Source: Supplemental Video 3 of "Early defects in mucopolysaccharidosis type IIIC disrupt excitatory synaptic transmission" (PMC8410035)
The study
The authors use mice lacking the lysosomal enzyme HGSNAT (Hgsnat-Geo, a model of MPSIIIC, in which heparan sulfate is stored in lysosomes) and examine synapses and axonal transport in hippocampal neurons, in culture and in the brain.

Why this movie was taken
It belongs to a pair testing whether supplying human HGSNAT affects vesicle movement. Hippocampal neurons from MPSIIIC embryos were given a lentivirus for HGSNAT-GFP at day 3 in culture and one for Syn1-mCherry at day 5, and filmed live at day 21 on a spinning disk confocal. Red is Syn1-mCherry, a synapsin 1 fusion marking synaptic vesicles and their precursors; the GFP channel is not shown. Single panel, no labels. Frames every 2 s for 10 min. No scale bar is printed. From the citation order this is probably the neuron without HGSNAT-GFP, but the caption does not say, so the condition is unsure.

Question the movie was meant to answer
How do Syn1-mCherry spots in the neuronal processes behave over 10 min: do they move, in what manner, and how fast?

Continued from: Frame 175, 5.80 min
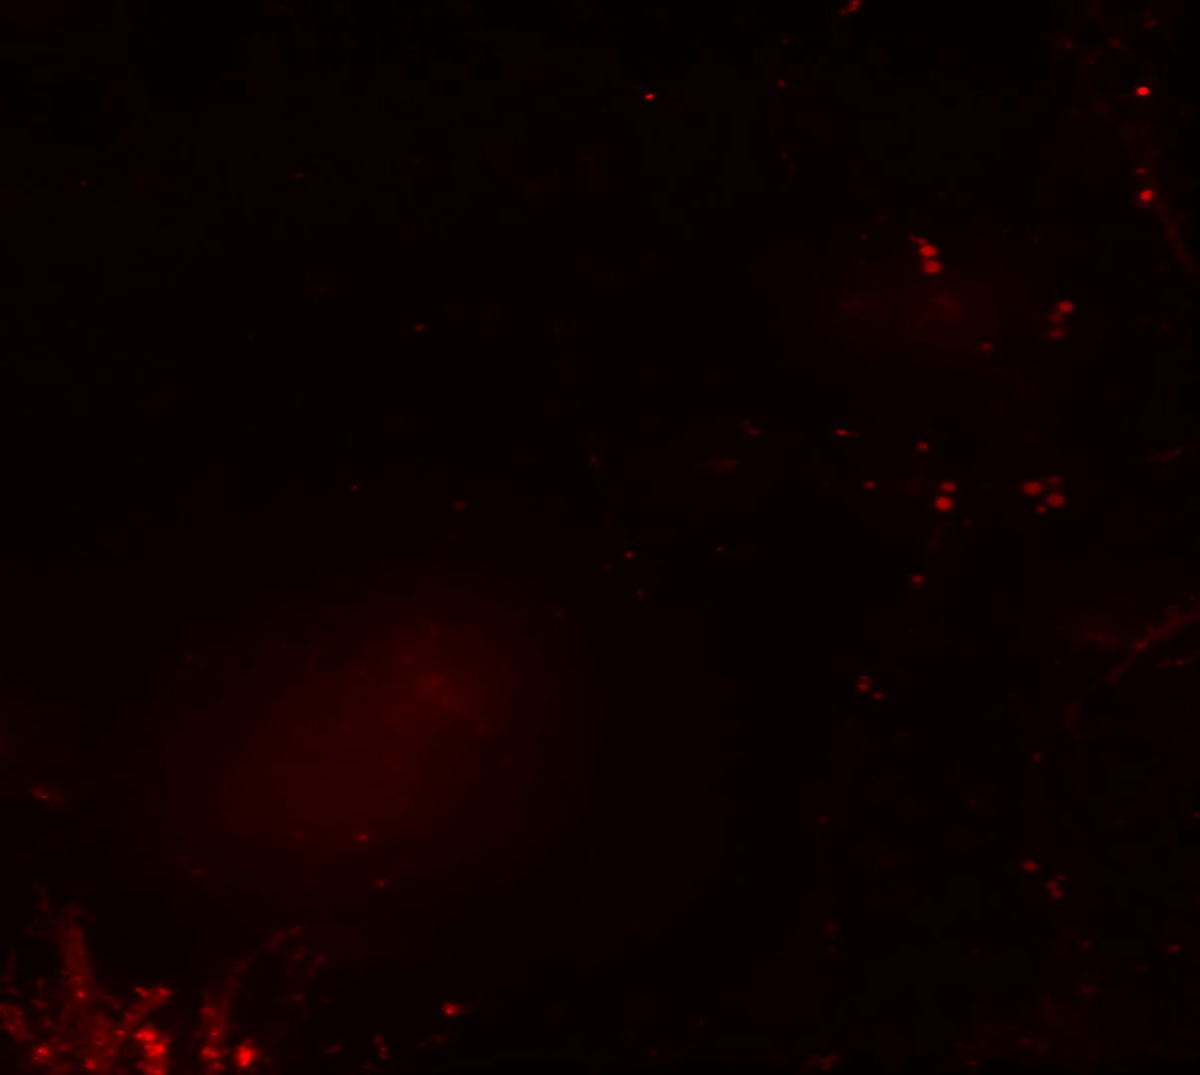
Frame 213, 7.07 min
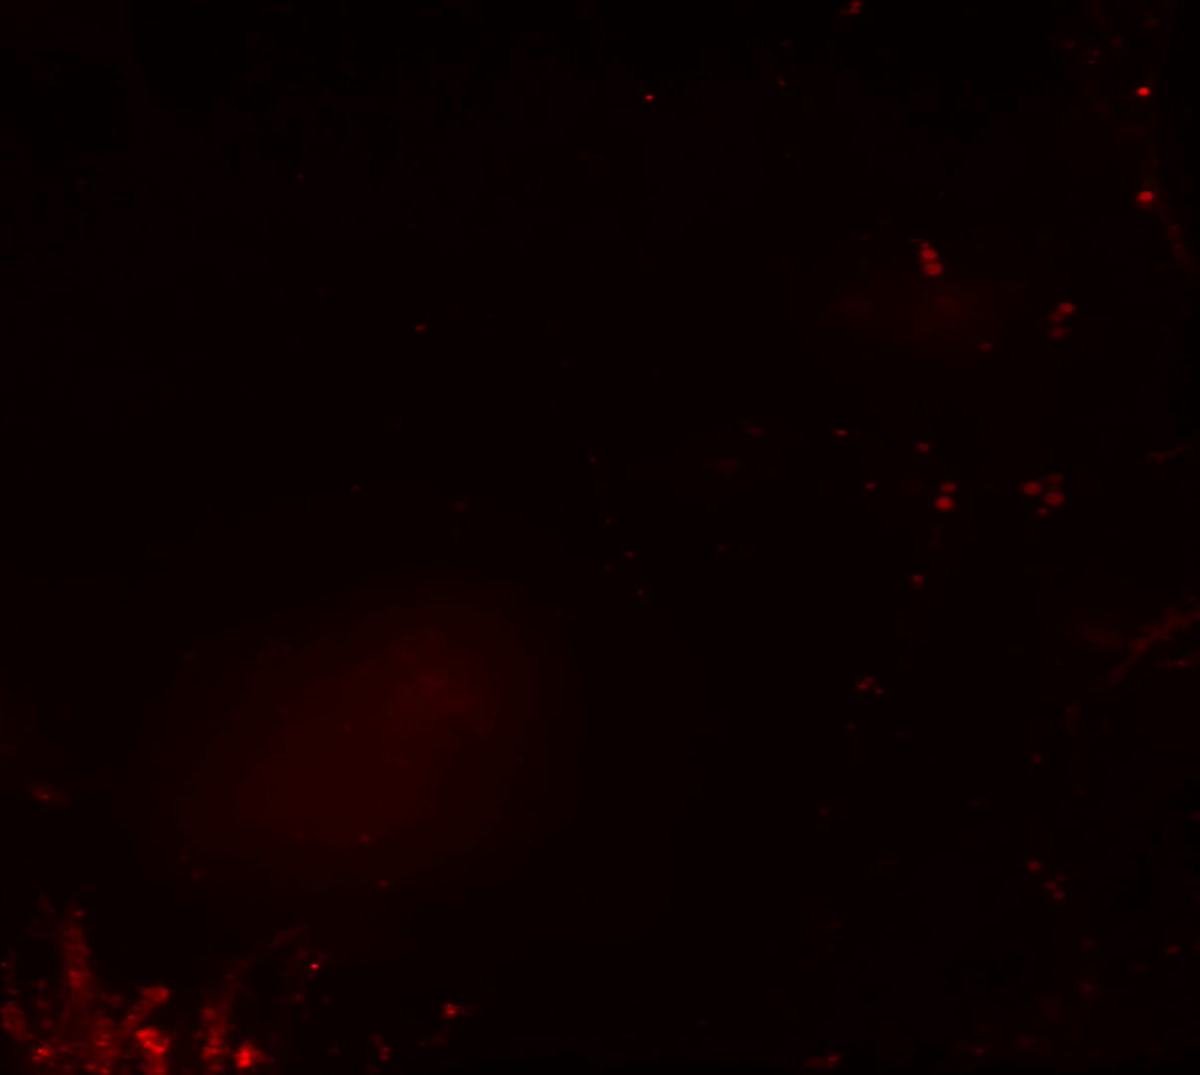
The neuron's fastest synapsin cargo crosses the open field beyond the thin axon. At 5.80–5.90 min a small packet moves about four of its widths along an otherwise invisible path. Between 6.50 and 6.70 min another takes the same path in the same direction, covering about eighteen widths in 12 s, with its quickest part roughly eight widths in 4 s, and then vanishes. Repeated straight, one-way runs on one path are the signature expected of motor transport along an axon's microtubules; if the packet's width is near the optical limit, perhaps 0.3–0.5 µm, the average would be roughly 0.5–0.8 µm per second. Brief disappearances suggest it leaves focus on the way.

Beside the heavily loaded arbor, a bright packet arrives: a dim spot shows on a fine branch at 7.00 min, and by 7.03 min it is several times brighter and about a width farther on. Fast delivery or a slide into focus would fit, since no longer approach is seen. Near the tip of a neighbouring branch, another small spot becomes distinct at about 6.6 min and then holds its place.

Elsewhere the clusters stay locked. On the process with the brightest boutons, the small spot beside the cluster that shifted earlier is no longer seen, through fading, merging or departure. Multi-part clusters keep their layout, consistent with tethering.

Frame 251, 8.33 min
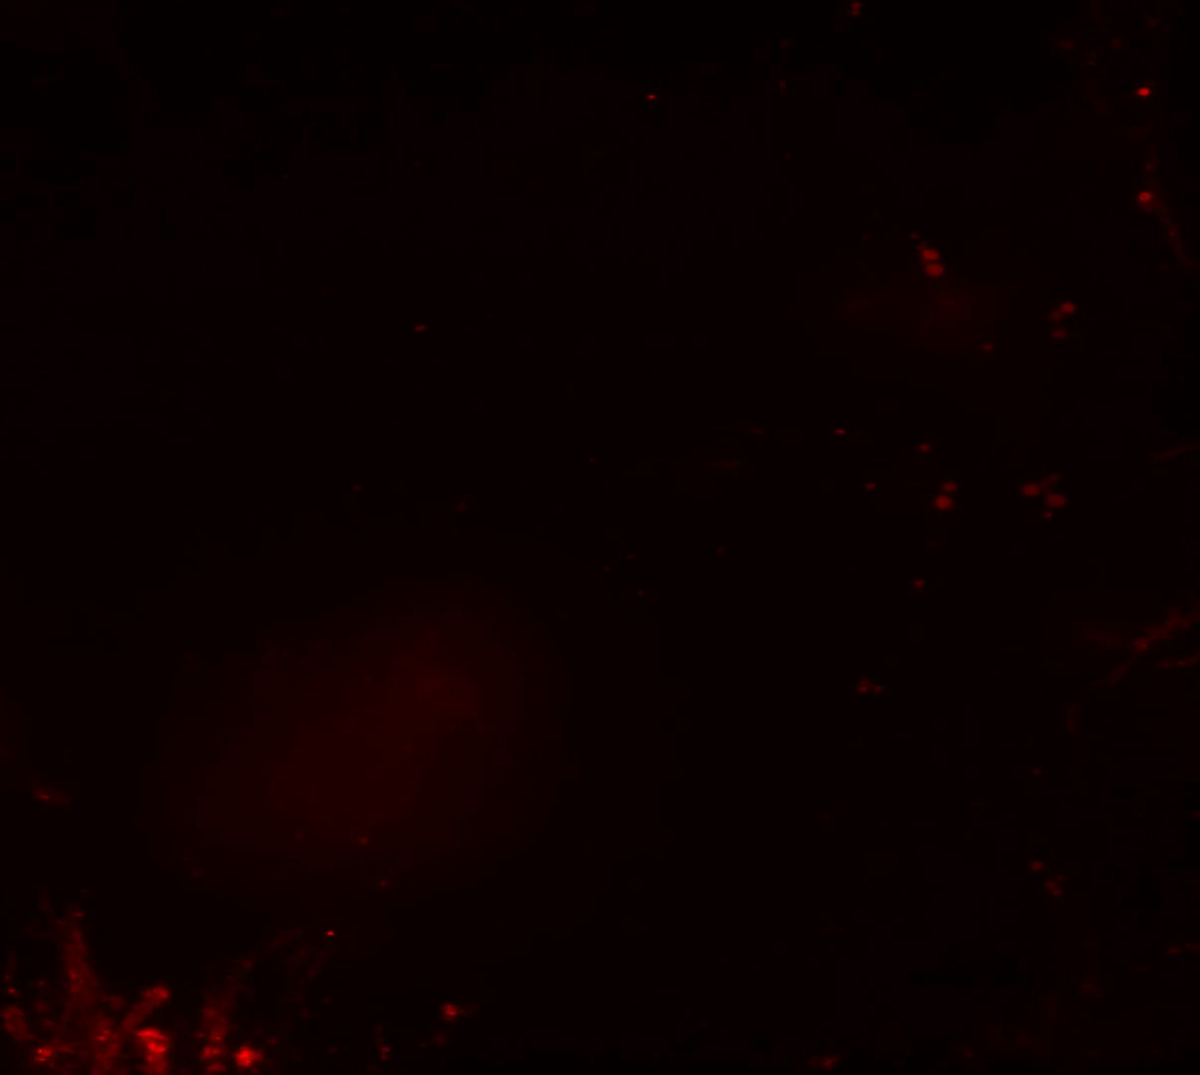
The packet that arrived beside the heavily loaded arbor pauses and then moves on in a short burst. It stays fixed from 7.07 to about 7.77 min, then covers about four of its own widths in roughly 6 s, and is nearly at a stop by 7.90 min. It then creeps about two widths farther in the same general direction and halts by 8.33 min. The nearby branches hold their positions, so the packet itself is moving. A move of this speed along faint fine branches fits a motor pull after release from a tether, followed by drag and recapture; in other work, an actin-driven bout of about 1 µm would look much the same (PMC7578807). What ends the pause cannot be seen.

Elsewhere, a faint solitary spot shifts by about its own diameter, while the multi-part clusters only readjust slightly within themselves. The thin axon's puncta keep fading in place, consistent with anchored vesicle clusters under bleaching.

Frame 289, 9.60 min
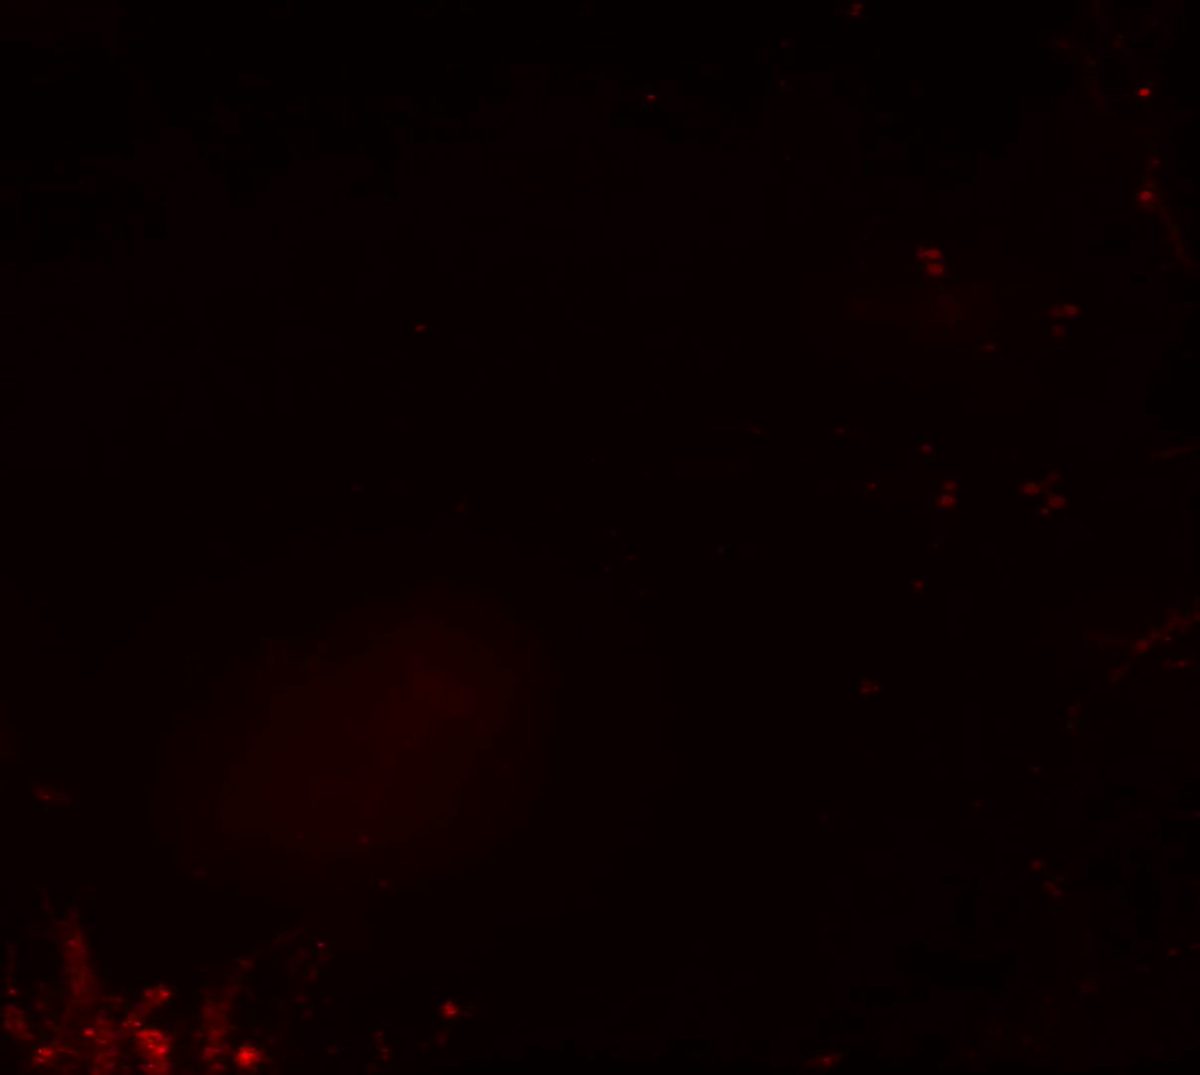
The synapsin-carrying packet beside the heavily loaded arbor turns round. It hardly moves until about 8.8 min, then heads back, covering nearly three of its own widths in all by 9.60 min and ending close to where it had first slowed at 7.90 min; most of this return falls between 8.9 and 9.2 min. The adjacent branches hold still, so the packet itself moves. A reversal onto its own path fits a switch between opposing motors, or a spring-like pull from a tether, better than steady delivery in one direction, though confined drifting could also cover this distance.

Elsewhere, a close pair below the thick process draws into one poorly resolved body, and the three-spot group readjusts, suggesting exchange or compaction within clusters rather than export. The remaining puncta dim in place, consistent with bleaching. Near the end of the recording, synapsin is still mostly anchored, with a few packets moving intermittently; without knowing this cell's condition, this cannot be ascribed to HGSNAT loss.

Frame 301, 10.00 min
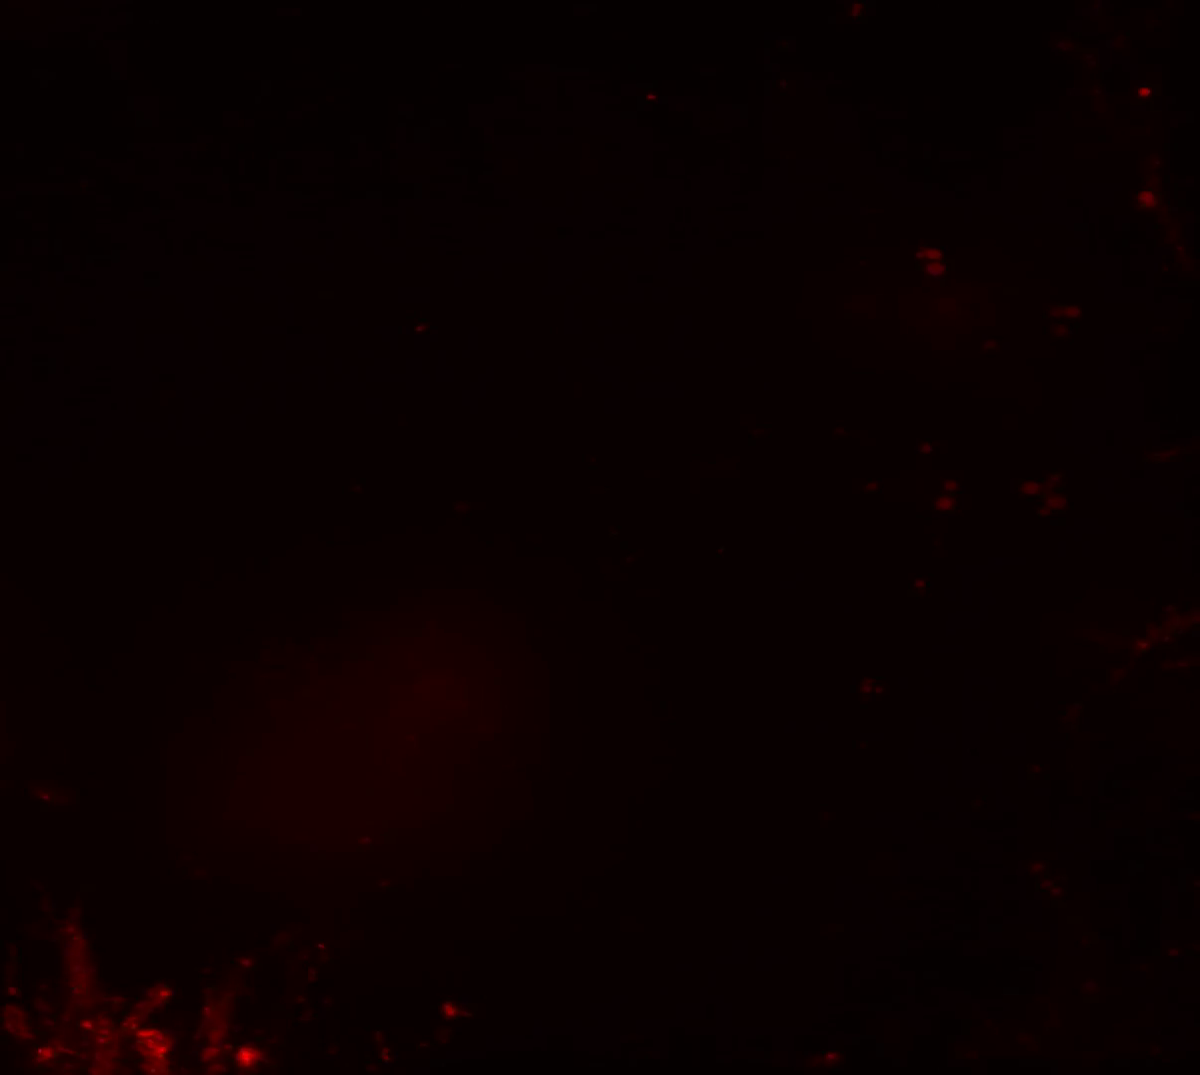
The synapsin-carrying vesicle system ends the recording almost at rest. The packet beside the heavily loaded arbor holds its place throughout this interval, so its return step ended in a stop, probably through recapture by a tether or a loss of motor engagement. The multi-part clusters keep their layout, with shifts well under one diameter. Small bodies below the thick process that looked poorly resolved at 9.60 min now show two spots each, so their drawing together was probably not fusion; loose exchange or slight refocusing would suffice.

Over the 10 min, most synapsin stayed in anchored clusters, as expected of boutons or stalled material. A minority moved in three ways: short steps within clusters, out-and-back shuttling, and occasional longer one-way runs, the fastest of them on an axon too faint to see otherwise. More such runs could have been missed, since fast, dim cargo needs every frame to be followed and bleaching hides it. The movie alone cannot tell whether HGSNAT loss causes the low mobility of most clusters, since mature boutons also anchor vesicles in healthy neurons.

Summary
Hippocampal neurons make synapsin in the cell body. In other work, part of it travels along axons with vesicle precursors moved by kinesin and dynein, and at boutons synapsin holds vesicles in clusters. Here most Syn1-mCherry stayed in stationary clusters along the thin axon and near the thick process, as expected of boutons or stalled material.

A minority moved, in three ways. Cluster members shifted against each other. Some cargo shuttled: a large body beside the thick process went out about two diameters and was back by 1.17 min, a packet below that process went five widths out and three back between 4.60 and 5.23 min, and the packet that arrived beside the loaded arbor at 7.03 min jumped four widths at about 7.8 min, crept on, and partly returned by 9.60 min. Others ran one way: within the arbor (0.30–0.6, 3.27–3.47 and 3.80–3.97 min), beneath the hazy cell body (1.05–1.37 min), and fastest in the open field beyond the thin axon (5.80–5.90 and 6.50–6.70 min). Motors probably drive the runs, and tethers or opposing motors the stops and reversals. Puncta and cell body all dimmed, mainly through bleaching, but thin-axon puncta dimmed faster, so focus drift or some redistribution probably adds.

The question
The movie answers partly. Most spots stay in place; compare clusters near the thick process at 2.00, 4.53, 8.33 and 10.00 min. A few move, usually in short steps with long pauses and sometimes with reversal, while neighbours hold still. Occasional longer runs occur, easily overlooked because the cargo is dim and crosses in seconds.

Speed is answered only relatively: about eighteen widths in 12 s for the fastest run, seven to eight in 12 s beneath the cell body, four in 6 s for the arbor packet, and four to five in 24 s for the slow traveller over the cell body. Without a scale bar, absolute speed is a guess; if a width is 0.3–0.5 µm, the fastest run averaged roughly 0.5–0.8 µm per second, in the range of microtubule motors. Axon polarity is unknown, so no direction is outward or return. The condition is uncertain. By the same measure, the companion movie had about twice the share of spots moving more than two widths in 20 s (6% against 3%), but its condition is not stated there either and it shows one other field, so no conclusion about HGSNAT follows.

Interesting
1. Two packets took the same dim path in the same direction within a minute. This suggests an axon with a steady one-way traffic that its low synapsin content makes visible only in motion. The runs are clear; the axon and its polarity are inferred. Marking axons and their initial segments, and blocking KIF1A or dynein, would give direction and motor.

2. Several cargoes turned back along their own path, even a large body. Opposing motors or elastic tethers could do this, and actin-driven bouts are known for shared vesicles (PMC7578807). The reversals are certain, the cause is not. Faster imaging with microtubule, actin and motor perturbation would test it.

3. Large bodies near the thick process consist of several lobes that shift against each other without dispersing, and thin-axon puncta fade to a few percent of their starting signal while the arbor keeps about a third. The bodies could be grouped boutons, or degradation-resistant mCherry in lysosomes or autophagic compartments; focus drift or starting brightness may explain much of the uneven fading. My confidence is low. LAMP1, LC3, VGLUT1 and bassoon labelling, and FRAP with focus locked in rescued and unrescued neurons, would decide.

